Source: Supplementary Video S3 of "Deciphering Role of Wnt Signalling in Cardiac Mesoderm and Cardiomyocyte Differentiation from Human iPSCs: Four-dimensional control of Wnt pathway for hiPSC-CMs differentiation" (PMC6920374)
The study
The authors differentiate human induced pluripotent stem cells (hiPSCs) towards cardiomyocytes by activating Wnt signalling with the GSK3β inhibitor CHIR99021, then blocking it with IWR1. They vary CHIR dose and timing, insulin and culture format.

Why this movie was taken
It belongs to the insulin experiments in monolayer culture and is labelled as cardiomyocytes differentiated with insulin; Video S4 is the version without. In these experiments insulin (1 µg/mL) was given with 10 µM CHIR for the first 24 h, followed by 0-5 µM CHIR without insulin for 48 h, then 10 µM IWR1 from day 3. The maintenance dose, hiPSC line and day filmed are not stated for this movie. Single panel, apparently transmitted light (looks like phase contrast), with no fluorescent marker described. No clock or scale bar is visible in the frames supplied; frame interval and magnification are not given.

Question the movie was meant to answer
Do cells differentiated with early insulin show contractile activity, and if so, where in the field and in what pattern?

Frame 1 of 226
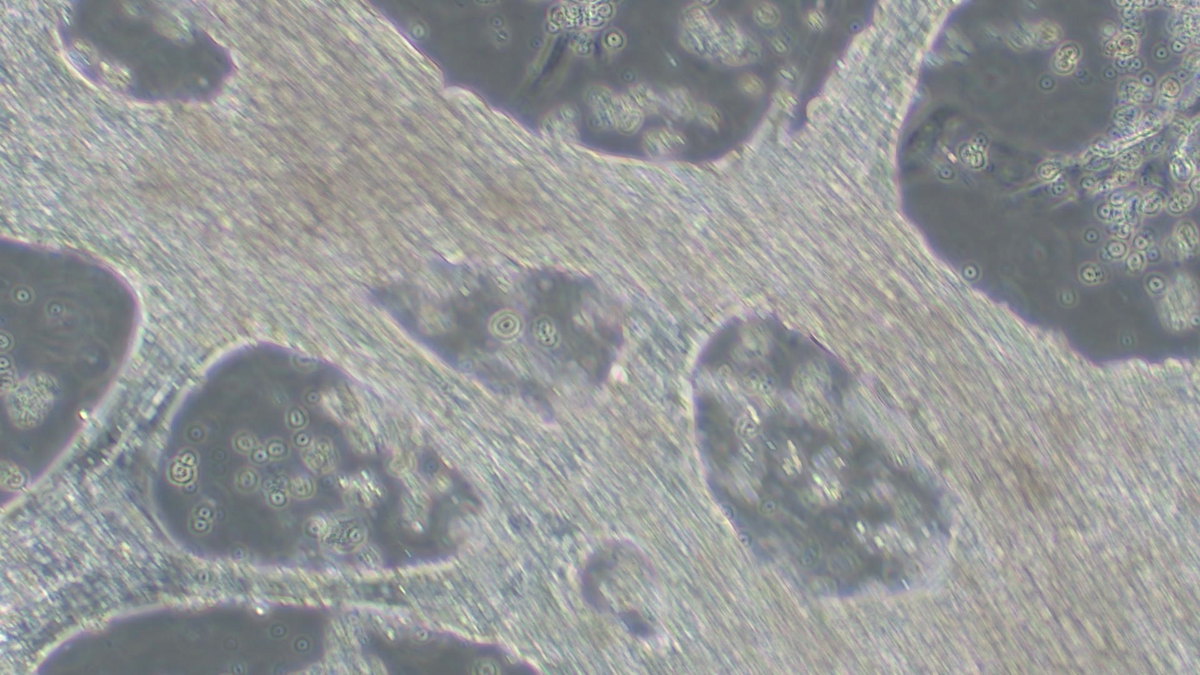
The hiPSC-derived cells here have built a connected monolayer of thick strands around rounded, cell-poor gaps. CHIR inhibits GSK3β, stabilising β-catenin and pushing pluripotent cells toward mesoderm; IWR1 then blocks Wnt signalling so that cardiac mesoderm can become cardiomyocytes. In cardiomyocytes generally, an action potential admits calcium, the sarcoplasmic reticulum releases more, and sarcomeres shorten; gap junctions pass the excitation on, so joined cells beat together. Insulin during early induction is often reported to oppose cardiac mesoderm formation, so the movie tests whether contractile tissue still emerges and how far it extends.

The strands are dense and continuous, and their smooth, concave borders suggest that the sheet is under tension and has pulled back from the gaps, although uneven growth or cell loss could also leave them. Rounded cells and clumps, probably dead or loosely attached, lie within the gaps. Fine parallel streaks cross much of the sheet, and could mean aligned cells. However, they also smear some clumps while many rounded cells stay crisp, so motion blur from tissue already moving mid-beat is quite likely. One frame cannot establish beating, and without a marker cardiomyocyte identity rests on the protocol; coordinated, repeated displacement would be the evidence to look for.

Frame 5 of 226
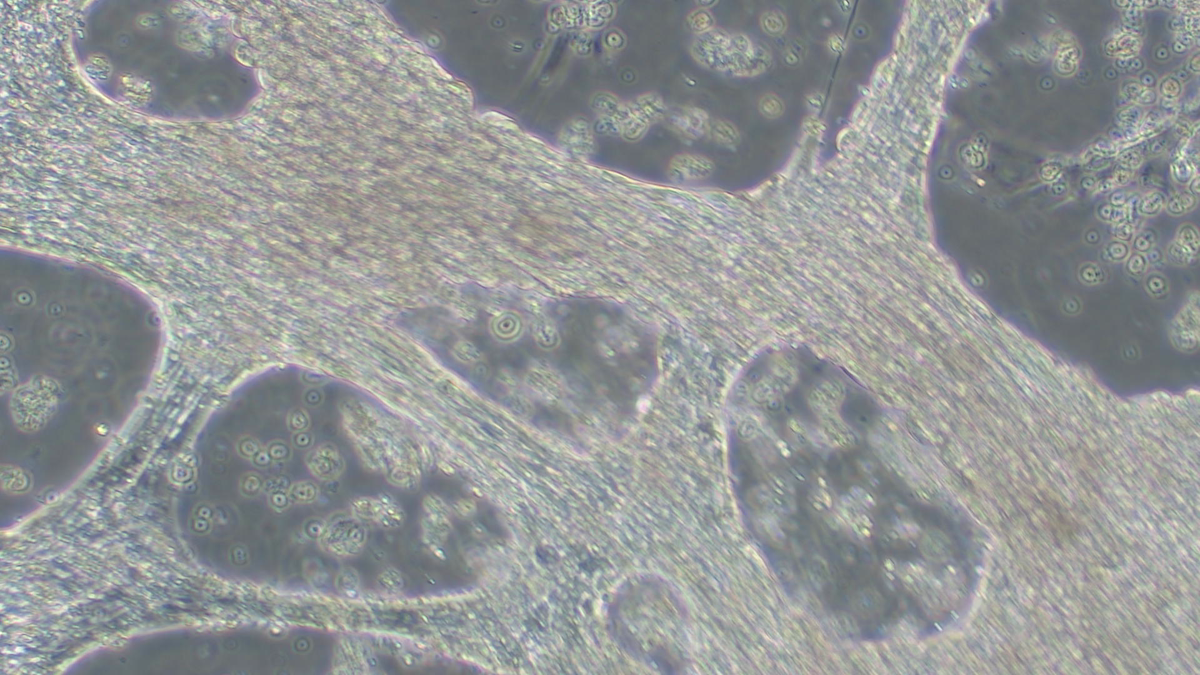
The sheet is moving as one mechanically coupled tissue, which supports active contraction. Every strand border shifts the same way, toward the lower right gaps, while isolated rounded cells in the gaps hold their places. One such cell is even overrun by an advancing border. Stage drift would have carried those cells too, so the tissue itself is sliding or deforming over the dish. Travel is modest on the far-left strands and greater on the thick central and right-hand strands, so the sheet is straining unevenly.

Fine streaks in the branching strand give way to grainy cell texture, so motion blur made much of the earlier apparent alignment and this region is probably slowing. Streaks persist elsewhere. Myosin-driven shortening beyond the field could be pulling the sheet through its cell junctions, or stretched tissue could be recoiling as a contraction relaxes. One-way displacement cannot separate these, nor prove rhythmic beating; a return stroke would help.

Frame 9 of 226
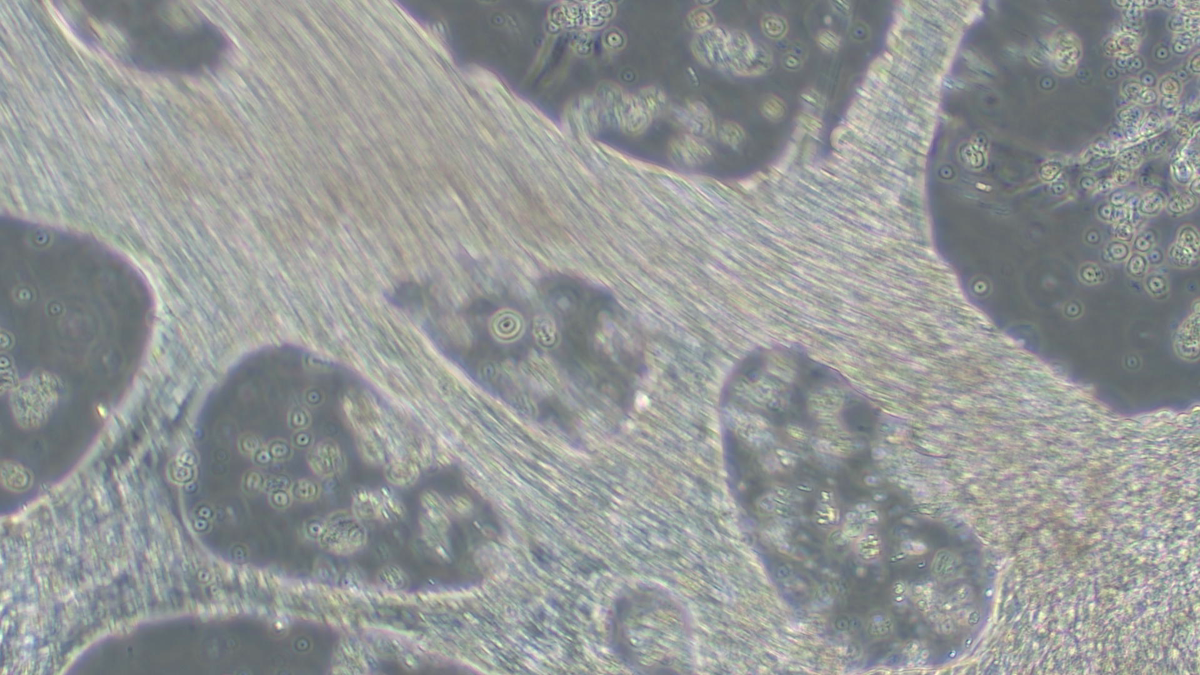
The sheet is turning round, and the turn passes through it in order. The upper-left strand pauses at frames 5-6, then sets off back toward the upper left, slowly at first and fastest at the end, undoing its earlier slide. The lower-right tissue is still finishing that slide: it carries on outward until about frame 8, then holds. The oval gap beside it lengthens by about a sixth while rounded cells in the gaps stay put, so the strand between these regions is probably being stretched along its length.

One reversal that reaches the lower right late would explain why the two ends briefly move in opposite directions, without needing two opposed pulls. Contraction at or beyond the upper left may first stretch the tissue between, so that force reaches the far end only after a delay. Delayed spread of excitation, or a separate contractile region at the lower right, could also explain the offset; motion alone cannot tell these apart.

Streaks in the upper-left strand swing with its travel while the lower-right cells look grainy, confirming blur rather than fixed alignment there. The reversal strengthens the case for beating; repetition remains unshown.

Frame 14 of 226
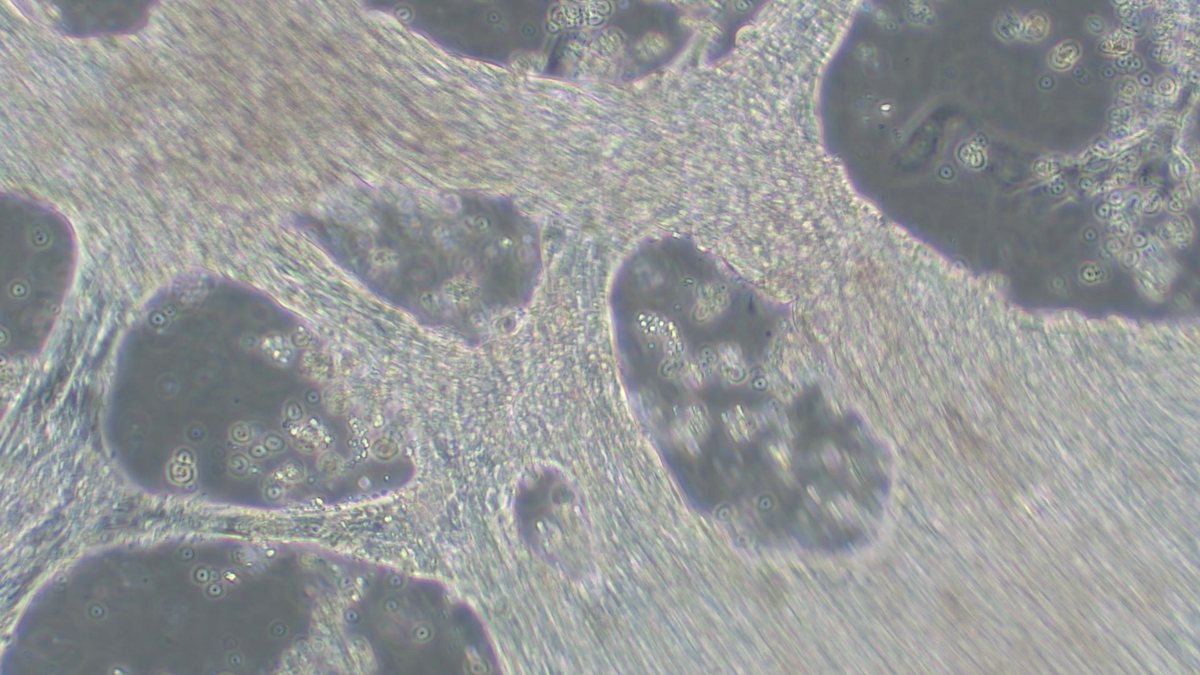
The whole visible sheet now joins the return stroke. The lower-right tissue, which had been heading the other way, reverses and follows the upper-left strand toward the upper left, while rounded cells on the dish stay put and one in the central gap meets the advancing border.

The stroke starts gently, is fastest soon afterward, then ends unevenly. The upper-left tissue stops first and turns grainy; the region between the central and oval gaps follows, while the lower-right is still streaked and moving. The oval gap lengthens, then shortens as its trailing end catches up. Tissue therefore seems to be hauled through its cell junctions like a compliant strap, with stretch taken up and then released.

Contraction toward or beyond the upper left, relaxation of an opposing region at the lower right, or both would fit. The lag may be mechanical rather than electrical. Faint streaks returning in the upper-left strand hint at another turnaround, but a repeated cycle is not yet established.

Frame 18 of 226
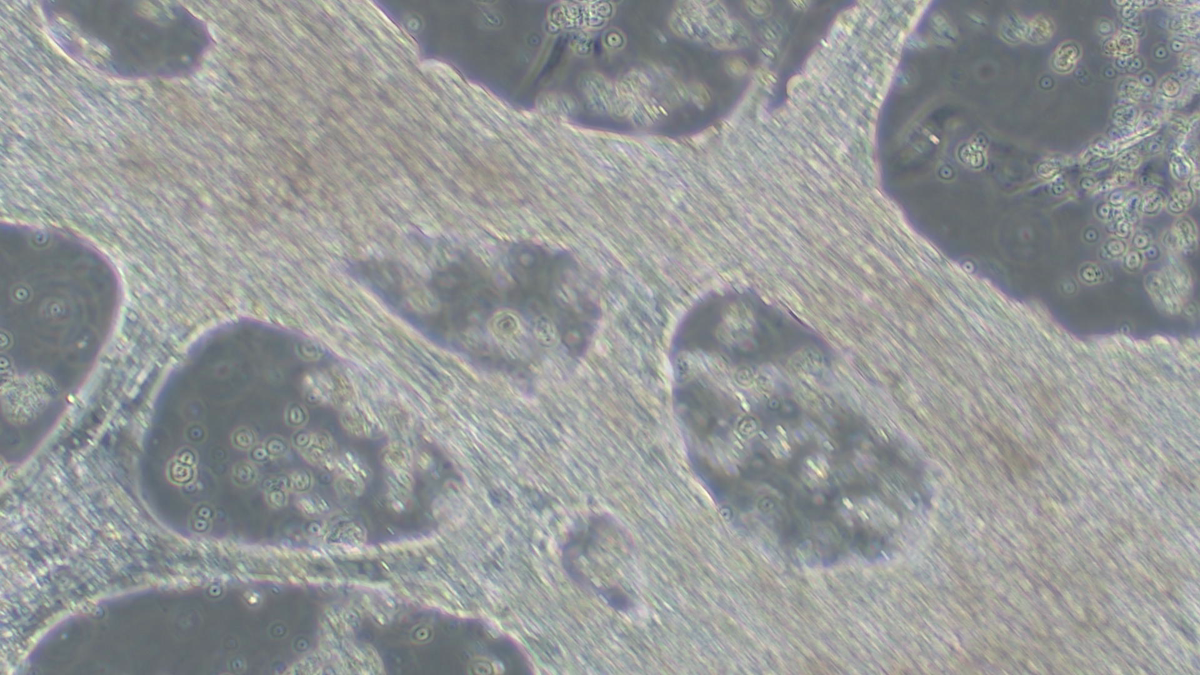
The sheet now repeats its first stroke, sliding back toward the lower right, so this movie has shown motion out, back and out again. Repeated reversal is hard to explain by a single recoil and makes rhythmic cardiomyocyte-like beating much more likely, although one repeat cannot establish a steady rate. Crisp rounded cells on the dish still hold position, while clumps smeared with the sheet are probably attached to it.

The turnaround passes through the tissue in order. The upper-left strand and central region start forward while the lower-right end of the oval gap is still finishing its return; the lower-right tissue then turns grainy and reverses. The two ends briefly converge, shortening the oval gap, before the sheet travels together. The tissue soon slides at a fairly even pace; one step, between frames 15 and 16, is about twice as long, but its streaks are no longer than in the next frame, so it probably reflects a skipped recording frame rather than a faster pull.

Local strand shortening, or relaxation upstream releasing stored stretch, could explain the convergence, followed by a pull from the lower right. The sequence fits spreading excitation, but elastic lag could produce it too.

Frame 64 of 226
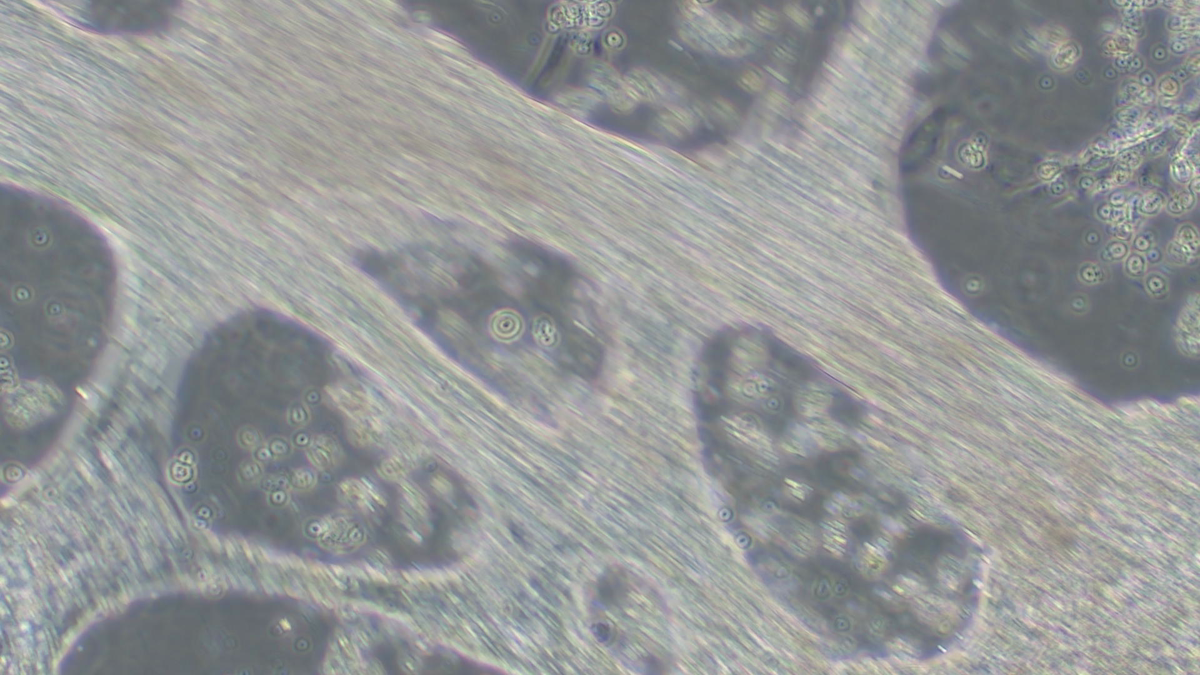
The sheet is beating regularly and keeps its structure from cycle to cycle: it passes through nearly the same arrangement around frames 14 and 49, and again at 18 and 53, which fits two beats of roughly 17-18 frames each. The same gaps survive and rounded cells on the dish remain in place, so the junctions evidently withstand repeated loading without visible tearing.

The two strokes differ. Sliding toward the lower right takes about eleven frames and slows into a near-pause at frame 60, when central cells turn grainy. The return starts in the upper-left strand while the lower-right tissue lags, then accelerates and takes only about half as long. In cardiomyocytes shortening is usually faster than relaxation, so the return is probably the power stroke and the outward slide mostly recoil, making the lower-right pull I suggested at frame 18 less likely. The direction of travel also turns during each return (around frames 27-31 and 43-48): streaks grow shallower in the upper-left strand but steeper in the center and lower right. The pull is therefore not along one line, perhaps because further regions contract and redirect it. Where excitation starts remains unknown.

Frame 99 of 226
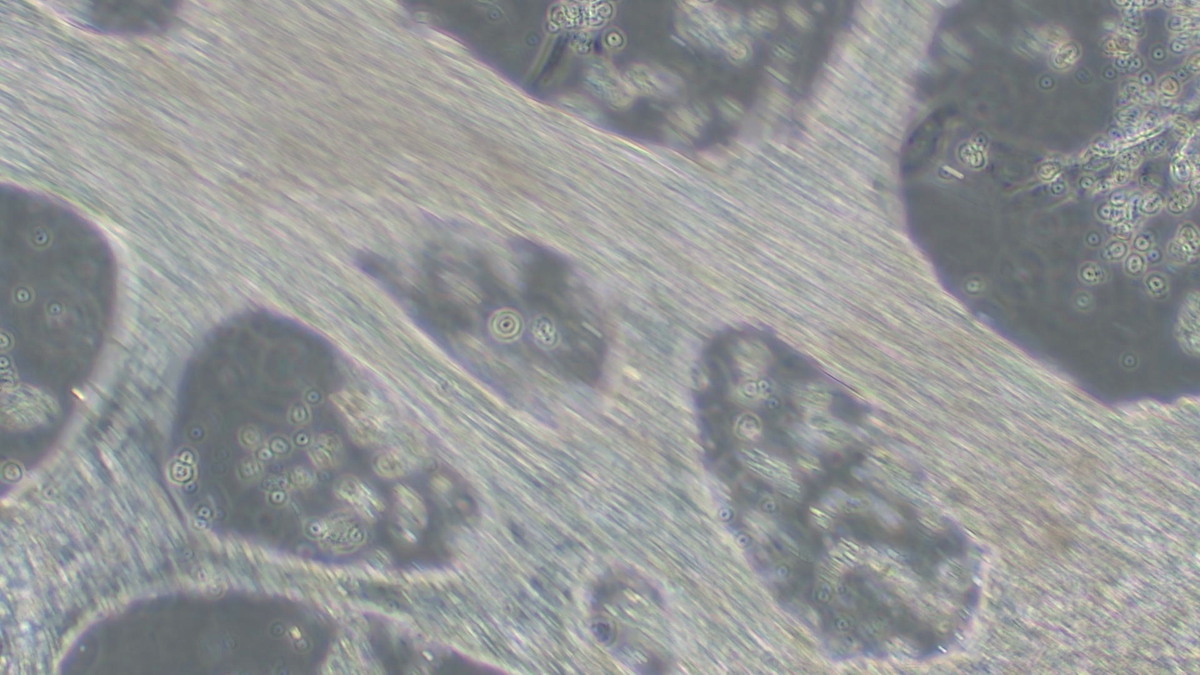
The beating tissue is holding both its rhythm and its architecture: it returns to almost the same position and stroke phase after 35 frames, fitting two more beats of 17-18 frames. Early insulin therefore did not prevent sustained contractile activity in this culture, though the movie alone cannot say how efficiently cardiomyocytes formed.

The upper-left tissue leads both turnarounds. At frames 84-86 it heads outward while the far end of the oval gap is still arriving, shortening the gap; after the pause at frame 95 it starts back while the lower-right cells remain grainy. A contractile source at or beyond the upper left, pulling and then releasing compliant tissue, would explain both lags, but delayed excitation could add to them. The outward slide keeps a nearly constant pace through its middle and slows only over its last few frames. A freely recoiling, damped strand would more likely start fast and fade, so gradual relaxation of the contracting cells probably sets the pace.

At the pause, the central junction resolves into densely packed, mostly unaligned cells. Clumps in the oval gap have rearranged although its borders recur, so some are looser than I suggested.

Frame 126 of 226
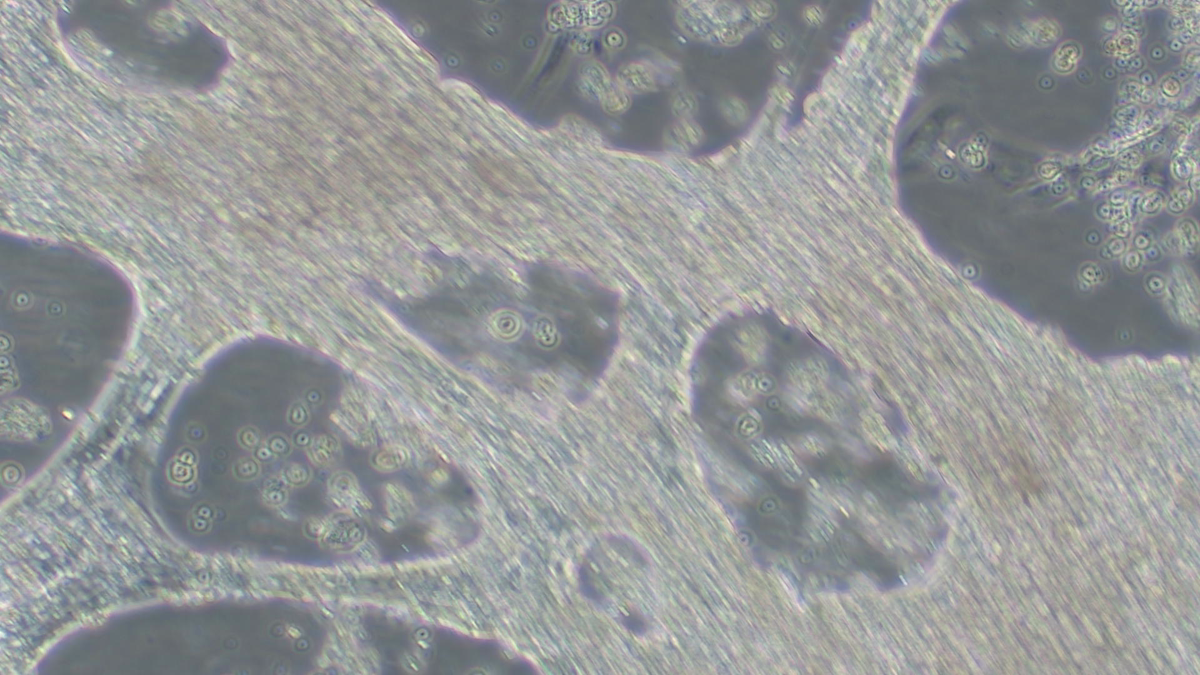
The tissue keeps its beat and shows no sign of tiring or tearing: frame 126 nearly repeats the arrangement at frame 108, and the pauses near frames 95 and 114 are 19 frames apart, so cycles now last about 18-19 frames. The size of the stroke is unchanged. The gaps survive, and the crisp rounded cells on the dish stay put as tissue slides past. The sheet is therefore probably free of the dish across much of this area and anchored mainly elsewhere.

Cells around the oval gap seem to be stretched before they shorten. The gap is already lengthening in the frame 113-115 pause, is longest during the rapid return through 117-120, when it reaches nearly a third more than its length in mid-slide, and shortens by 122, after the upper-left tissue has stopped. Upstream cells probably contract first and load their neighbours through shared junctions. The later shortening could be those neighbours contracting in turn, or passive catch-up; calcium or voltage imaging would separate these.

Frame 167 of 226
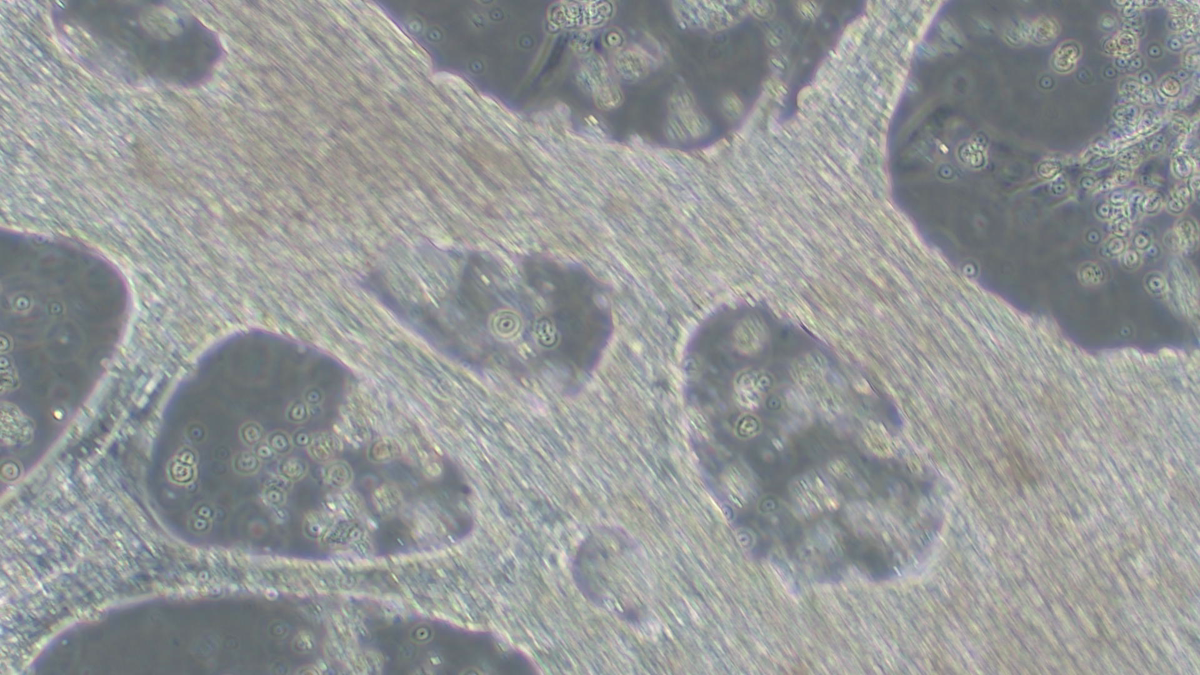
The sheet goes on beating strongly as one tissue, with no sign of slowing. It pauses near frames 114, 128, 133, 144 and 153, so four beats, not two, separate the first and last of these. The beats after 128 and 144 look abrupt, but the tissue's streaks are no longer than at the matching moments of ordinary beats, although it shifts several times farther between frames. The cells are therefore probably moving at their usual speed while the recording skips frames, in runs around 128-141 and 144-149. Truly faster or premature beats should have smeared the cells much more. Beat rate cannot be read across these runs.

The stroke itself is preserved. Frame 129 again catches the upper-left strand streaked while the lower-right cells are grainy. In the well-sampled beat that follows, cells upstream are already streaked at frame 154 while the central junction is still grainy, and the lower-right cells start later. The oval gap stretches by roughly a fifth to frame 159, then shortens by 163 as the outward slide resumes. This repeat supports a consistent upstream lead, whether electrical or mechanical. The gaps and dish-bound cells persist, so junctions and contractile machinery show no visible failure.

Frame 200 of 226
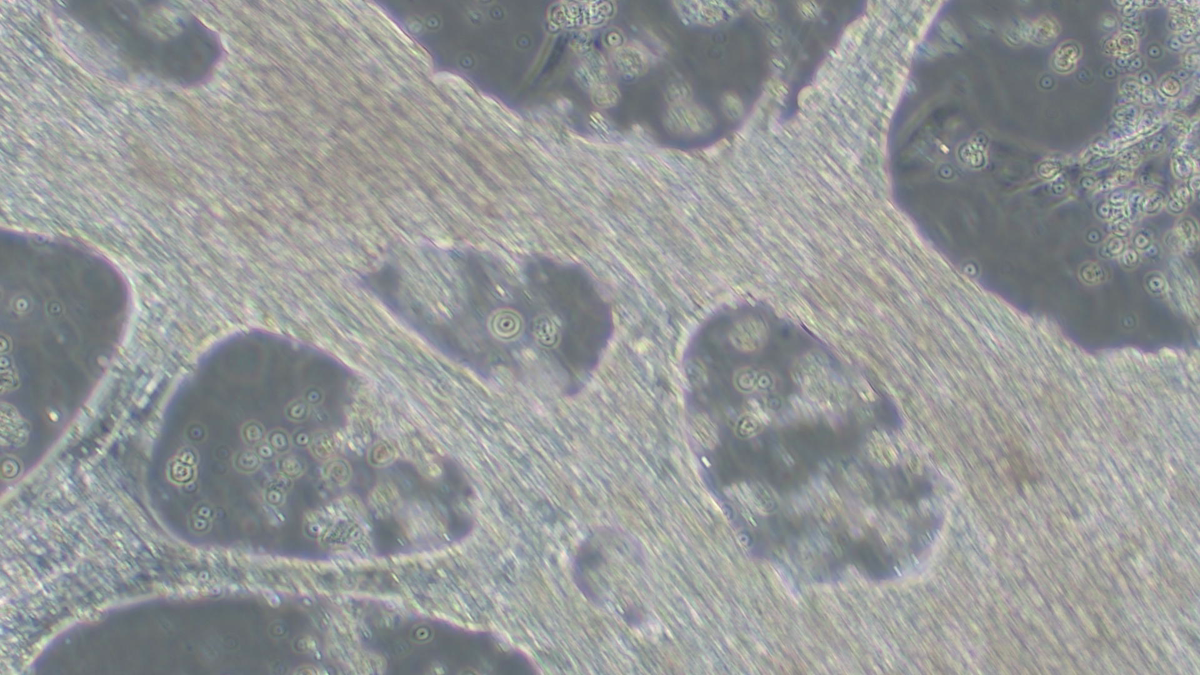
The sheet keeps beating without a lasting decline. Frames 167 and 200 catch almost the same outward-slide position two beats apart, averaging 16-17 frames per beat, with frame 183 close to the same phase between them. Single intervals differ more: the pauses near frames 153, 172 and 187 are about 19 and 15-16 frames apart. Spontaneously beating hiPSC-cardiomyocytes can vary in this way, but occasional double-length steps without longer streaks suggest that the recording drops frames here too, so differences of a frame or two cannot be assigned to the cells.

The upstream lead also recurs. At frame 189 the upper-left tissue is already streaked while the lower-right cells are grainy, and by 194 it has stopped while they still move. The oval gap is lengthened through 191-194, then shortens by 196. Its borders return almost exactly, so the tissue stretches elastically and its junctions show no visible slippage. Inside it, clumps have shifted, opening a clearer band across its middle; loose cells are probably being stirred or dragged by the moving walls. Early insulin therefore remains compatible with strong, coordinated beating here.

